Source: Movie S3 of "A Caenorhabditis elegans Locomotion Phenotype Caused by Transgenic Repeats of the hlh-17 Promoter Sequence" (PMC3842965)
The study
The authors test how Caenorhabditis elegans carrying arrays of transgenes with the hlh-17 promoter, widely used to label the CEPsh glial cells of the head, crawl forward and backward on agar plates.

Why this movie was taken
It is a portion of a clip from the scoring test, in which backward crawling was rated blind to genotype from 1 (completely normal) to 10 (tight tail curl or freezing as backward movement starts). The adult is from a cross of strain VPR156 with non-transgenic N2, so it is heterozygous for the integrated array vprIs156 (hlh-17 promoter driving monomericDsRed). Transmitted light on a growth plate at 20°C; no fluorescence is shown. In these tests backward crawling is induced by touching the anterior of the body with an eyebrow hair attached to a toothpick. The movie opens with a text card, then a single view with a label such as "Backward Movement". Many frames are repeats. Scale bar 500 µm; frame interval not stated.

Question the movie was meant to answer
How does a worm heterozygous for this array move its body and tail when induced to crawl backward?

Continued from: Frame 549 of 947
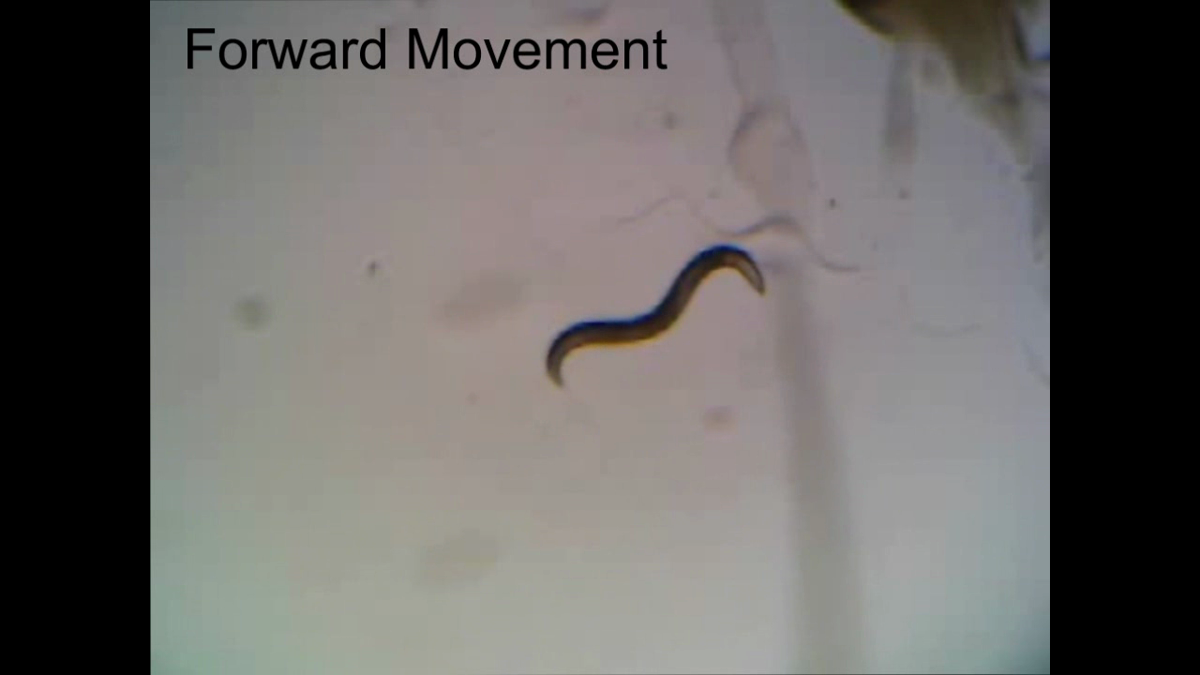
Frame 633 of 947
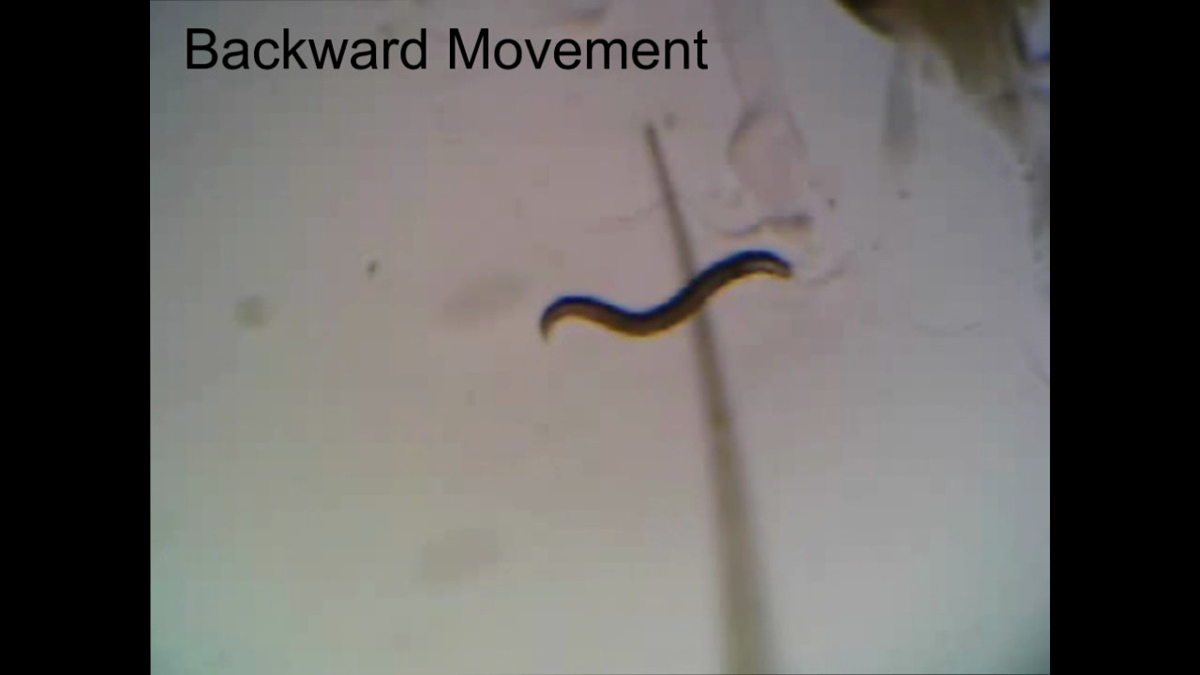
The worm has reversed again, giving a second look at how its tail starts backward crawling. It first keeps moving forward, with the head turn passing tailward and the old tail hook running out. After the hair returns to its head and crosses the nose, it slows, stops and backs up. Exact contact is hard to time, so the trigger could be ALM/AVM touch or nose-touch neurons such as ASH and FLP; both can recruit AVA in wild type.

At onset the tail tip turns up into a moderate hook, extending the bend already there. The hook soon opens into a posterior bend that drifts only about 0.05 mm on the agar while the head retreats nearly 0.2 mm. The tip then bends the opposite way, so A-type excitation and D-neuron release are probably alternating again. The front bend meanwhile runs out at the head.

This onset shows no tight curl or freeze, supporting the mild score. The newest tail hook is about as sharp as the onset hook and still unresolved, and the hair now crosses mid-body without yet visibly stopping the reversal.

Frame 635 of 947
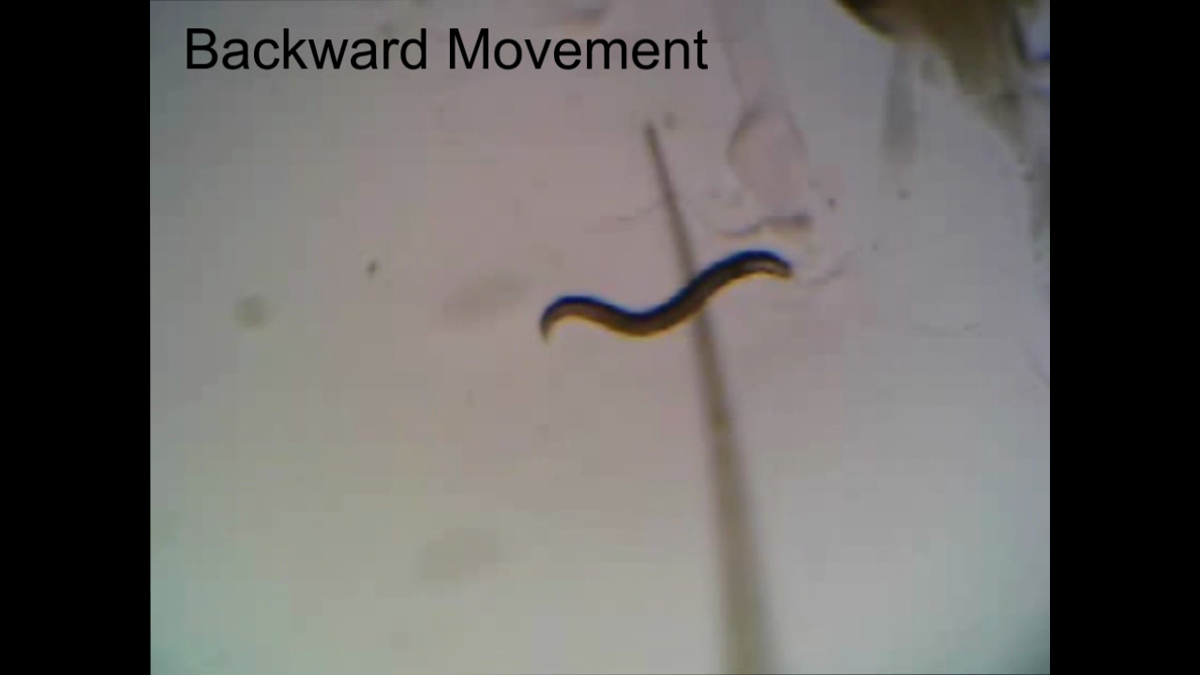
The worm shows no measurable change over these two frames. Its tail hook, body bends and head all hold the same position on the agar, so this interval neither advances nor interrupts the reversal. The hair across mid-body is equally still, and the movie contains many repeated frames, so this is most likely the same instant shown again and not a freeze of the worm.

The tail hook therefore remains unresolved. Its tip points to the side opposite the next bend forward and does not touch the body, a posture that a normal tail-to-head wave could produce as A-type neurons excite one side and D neurons relax the other. Whether the muscle on the hooked side is released on time can be judged only when the worm next moves.

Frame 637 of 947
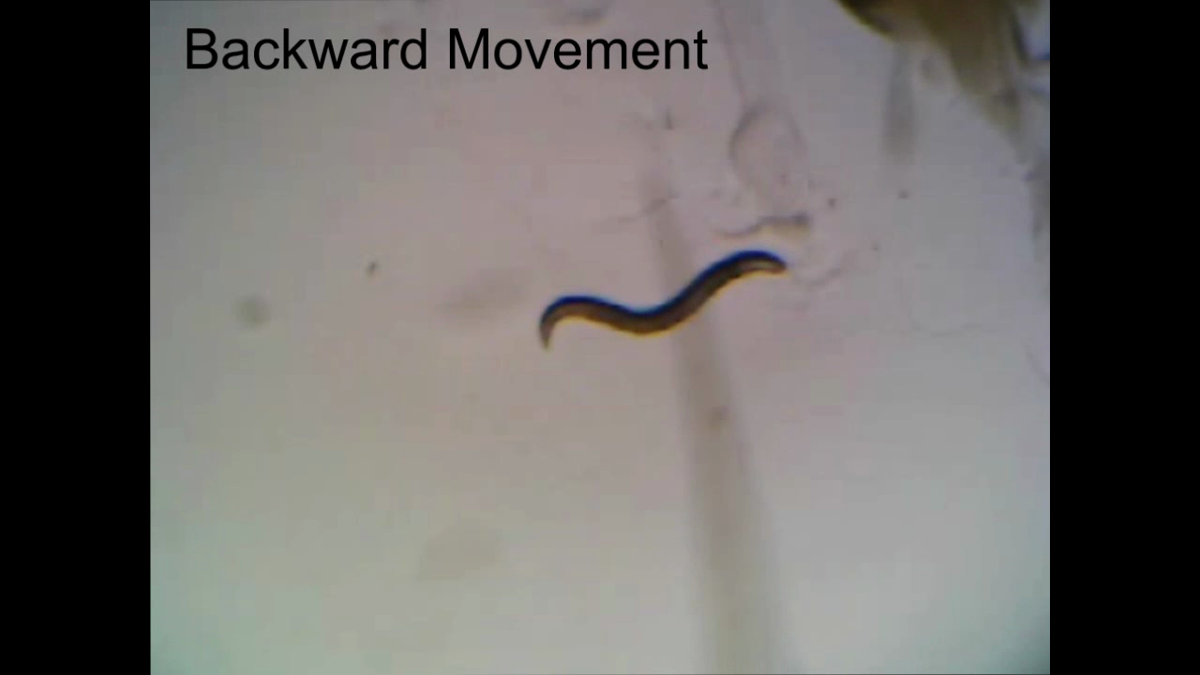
The worm is still backing up, and its tail hook has grown slightly longer. The head draws back by about 0.02 mm and the tail tip advances by a similar amount around the hook, while the two bends ahead of it stay nearly fixed on the agar. The body is therefore sliding tail-first through its own bends with little slip. This small step supports the earlier reading that the unchanged posture was a repeated image and not a freeze.

Muscle on the hooked side is probably still shortening under A-type excitation, with D neurons relaxing the opposite side, as at the start of earlier backward bends. The hook remains open and does not touch the body, but it has not begun to unbend, so timely release is still untested.

The hair blurs out of focus, probably as it lifts off the worm. The reversal continues, so mid-body contact, if any, did not stop the backward drive.

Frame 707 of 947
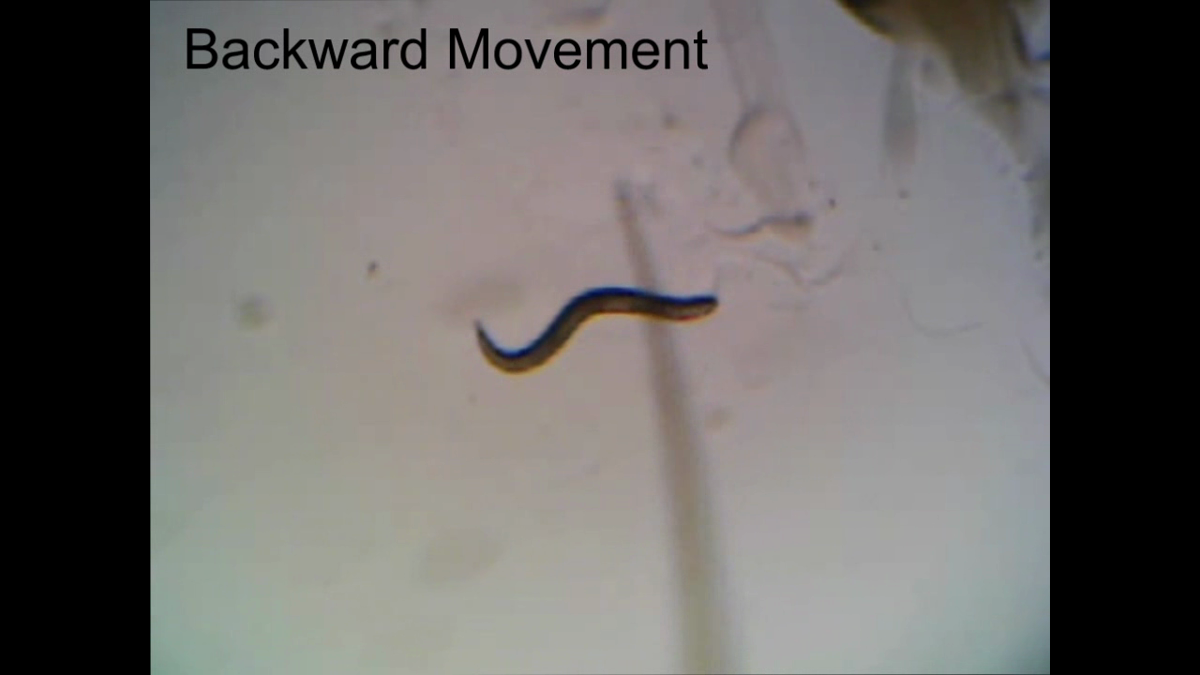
The worm has completed another half-cycle of its reversal, and the tail muscle passed the release test left open last time. The hook unbends almost at once as the worm resumes backing up. The tip then turns to the opposite side, but backing drops to about half speed for roughly half of the interval before the bend deepens into a broad J. This is the order expected if D neurons silence the old side while A-type neurons excite the new one, only slower than before.

The former hook becomes the mid-body bend, and the older bend ahead of it moves into the anterior. As that bend runs out, the head swings to one side and then comes back nearly into line. By the scale bar, the head retreats by about 0.2 mm. The bends drift roughly 0.1 mm headward, so some of the wave slips.

The new bend is deep but open, with the tip clear of the body. It keeps deepening during the slow stretch, unlike a frozen tight curl. The hair crosses the anterior again and again here, so it may hold the worm back mechanically even as touch would renew AVA/AVD drive.

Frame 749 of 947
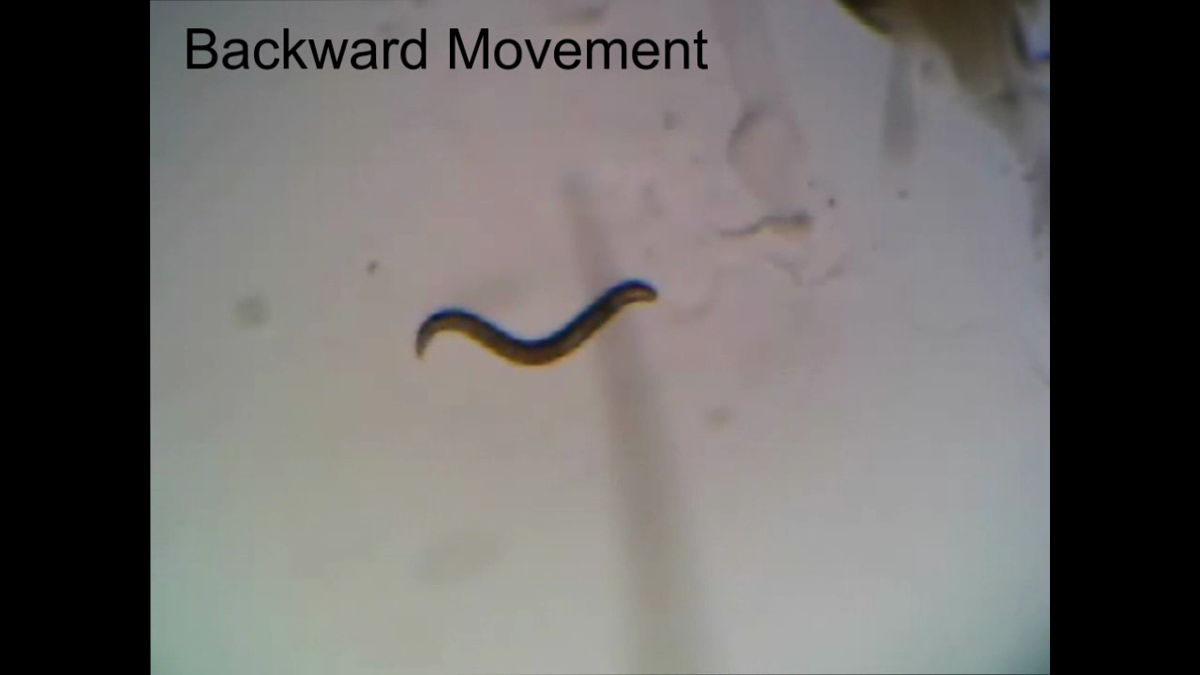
The worm has finished another half-cycle of backward crawling. The deep tail J left open last time unbends within the first half of the interval and moves on as the mid-body bend. The tip then passes through straight, turns to the opposite side and is deepening into a new hook. Tail muscle has thus switched sides again without a stall, as expected if D neurons quiet each side while A-type neurons excite the other.

The front bend passes into the head, briefly making it curve sharply, and is now running out at the nose, leaving a faint groove on the agar the head has vacated. The head retreats nearly 0.2 mm, while the bends drift nearly 0.1 mm headward, so travel includes modest slip.

The hair comes into focus across the anterior twice. After the second pass backing slows slightly and then resumes, so AVA/AVD drive probably persists. The newest hook is open, with its tip clear of the body, which still fits mild tail bending.

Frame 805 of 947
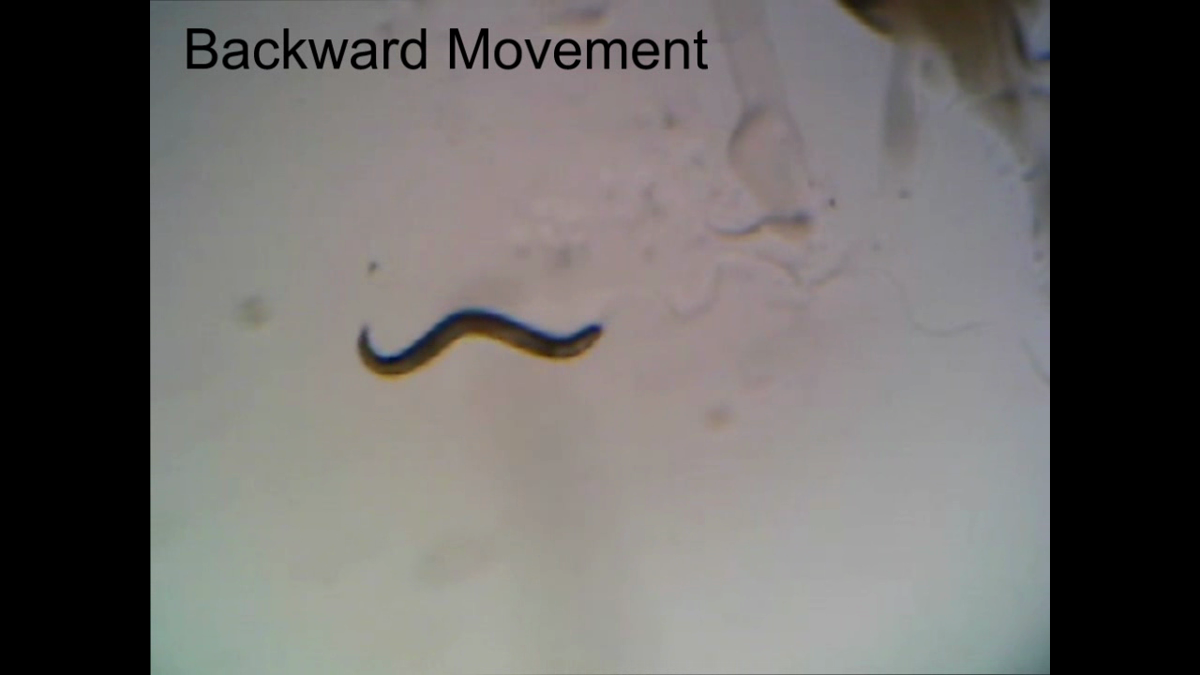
The reversing worm completes another half-cycle at the tail, so the hook left open last time was a normal bend and not a held curl. That hook opens almost at once and its bend becomes the one behind mid-body. The tip then passes through straight, turns to the opposite side during a slow stretch lasting over a third of the interval, and deepens into a broad J, still clear of the body.

Because the tail leads, it has no bend ahead of it to copy and must generate each one. In other *C. elegans* work, A-type motor neurons act as local oscillators, with DA9 and VA12 the most posterior of them [PMC5780044]. This steady side-switching suggests that they and the D neurons still work here.

The head retreats about 0.2 mm. The bends hold nearly still at first, then slip headward by less than 0.1 mm. The hair crosses the head as progress slows, so it may briefly hinder the body mechanically while its touch renews AVA/AVD drive. Whether the new J opens as promptly is unresolved.

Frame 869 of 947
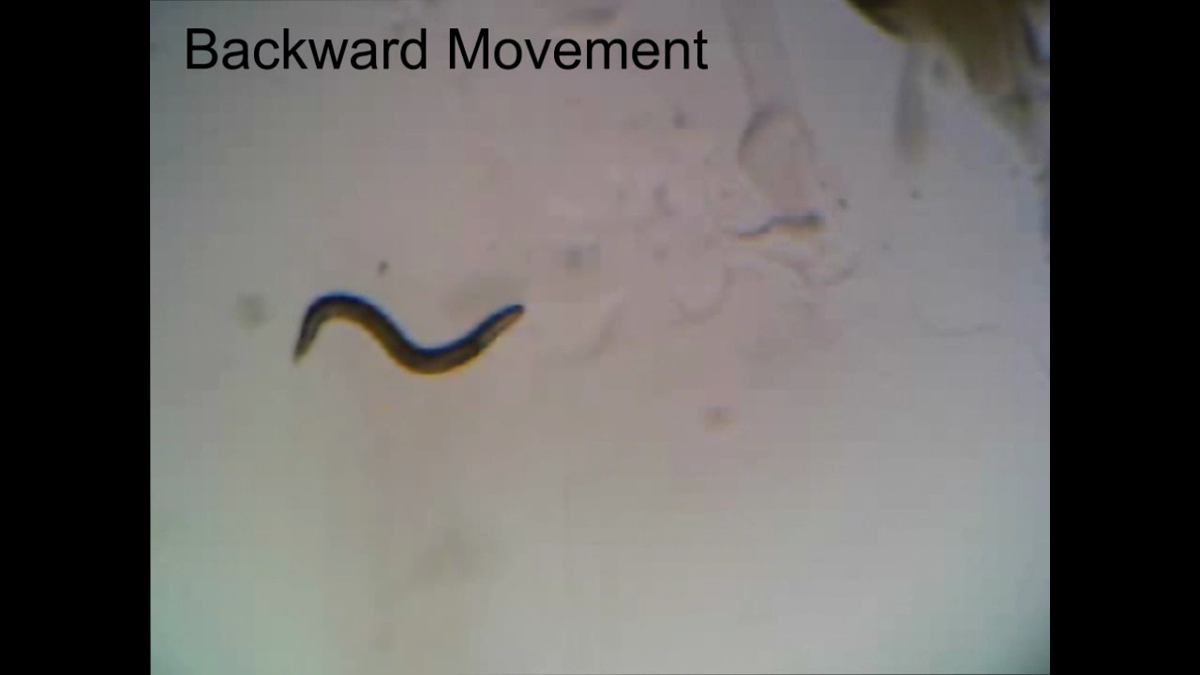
The reversal continues, and the tail releases contraction first on one side and then on the other. The J left open last time unbends at once and becomes the mid-body bend. The tip then passes through straight and bends the opposite way into a deep hook of about 110°, the deepest tail bend so far, which itself begins to open by the end as the tail extends behind the posterior bend. Depth alone therefore does not stop release.

In other work, worms defective in GABA transmission shorten when harshly touched on the head, because dorsal and ventral muscle contract together [PMC7986531]. This worm keeps its length of about 0.8 mm and keeps alternating, so A-type excitation and D-neuron cross-inhibition probably still work in this heterozygote.

Meanwhile, the old mid-body bend travels into the head, curves it briefly and runs out, leaving it nearly straight. The head retreats fairly steadily by over 0.25 mm. The posterior bend first holds its place on the agar, then slips headward by roughly 0.1 mm. The hair crosses just behind the head midway without interrupting backing, and any contact there would reinforce AVA/AVD drive. The mild score still fits.

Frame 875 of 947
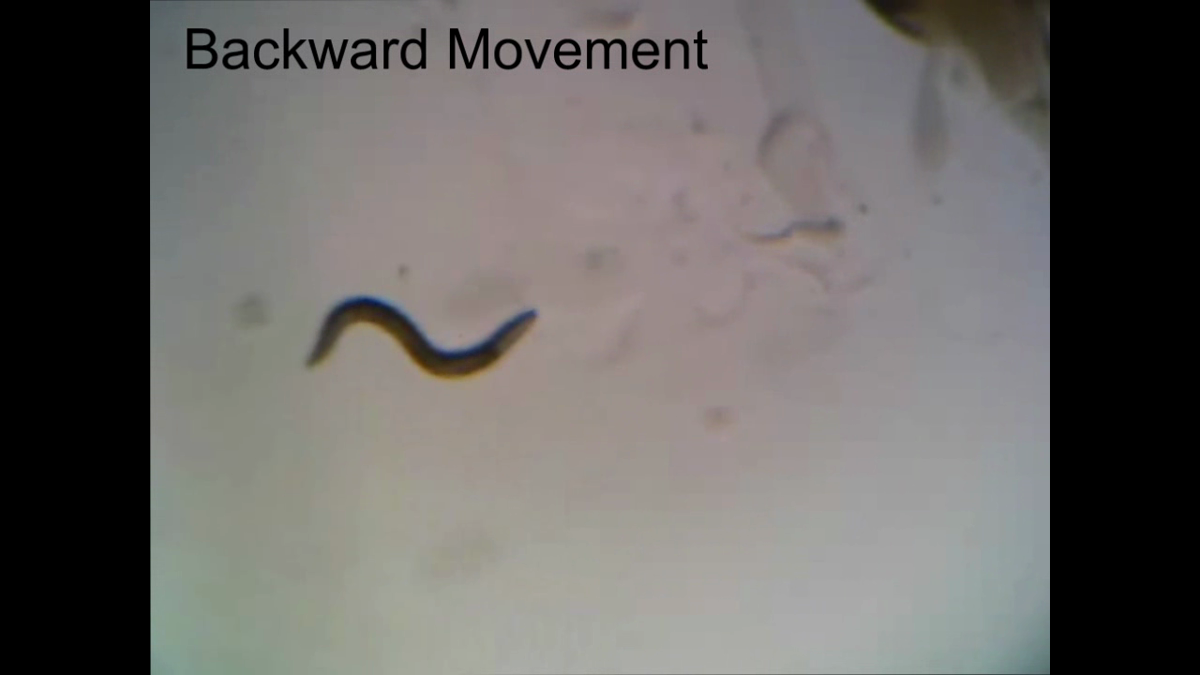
The worm is still reversing, and its tail muscle is completing another release: the hook that had begun to open unbends further, so the tail now slopes back more nearly straight behind the posterior bend. The tip may even flare slightly the opposite way, probably the first sign of the next side switch, as D neurons relax the old side and A-type neurons begin exciting the other.

The plate shifted headward, so the worm's apparent headward move is not forward crawling. Relative to marks in the agar, head and tail both move about 0.02 mm tailward, while the two main bends hold their place to within about that small distance. The tail-to-head wave therefore still drives travel, with too little slip to measure over this short step.

No hair touches the body, so AVA-driven backward drive probably continues without renewed contact. The hook's prompt opening again argues against a tight curl; the new tip bend is still too slight to judge.

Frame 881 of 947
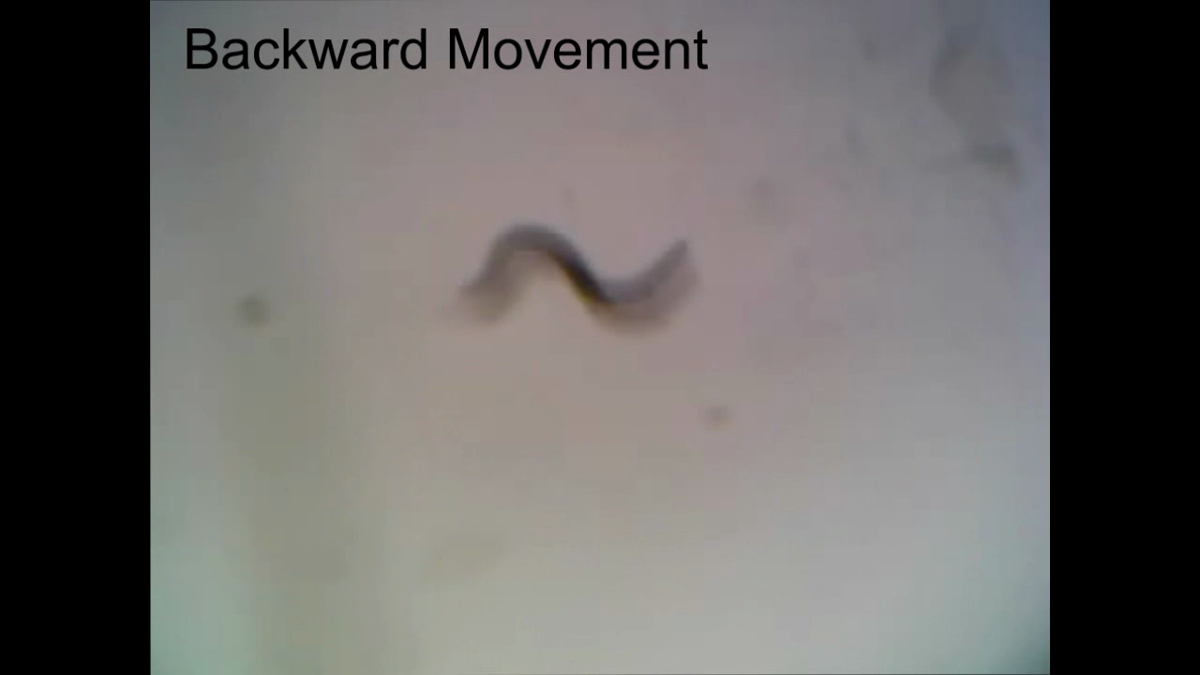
The worm keeps reversing, and its tail is taking up the side switch only hinted at last time. The tip now flares clearly away from the curve of the posterior bend, giving the tail a shallow S. Tail muscle on the new side is therefore probably starting to shorten under A-type excitation, while D neurons let the old side lengthen.

The plate moves headward again, which explains the worm's apparent jump in that direction. Against marks in the agar, head and tail instead slip back by about 0.02 mm, while the two main bends hold almost still. The body is again sliding through its bends with little slip.

By the end, plate motion smears the image, so the last tail posture cannot be read and the blur is not a twitch or thrash. No hair is seen on the body, so backward drive probably persists without fresh touch. The new bend shows no tight curl while it is visible, but its final depth is unknown.

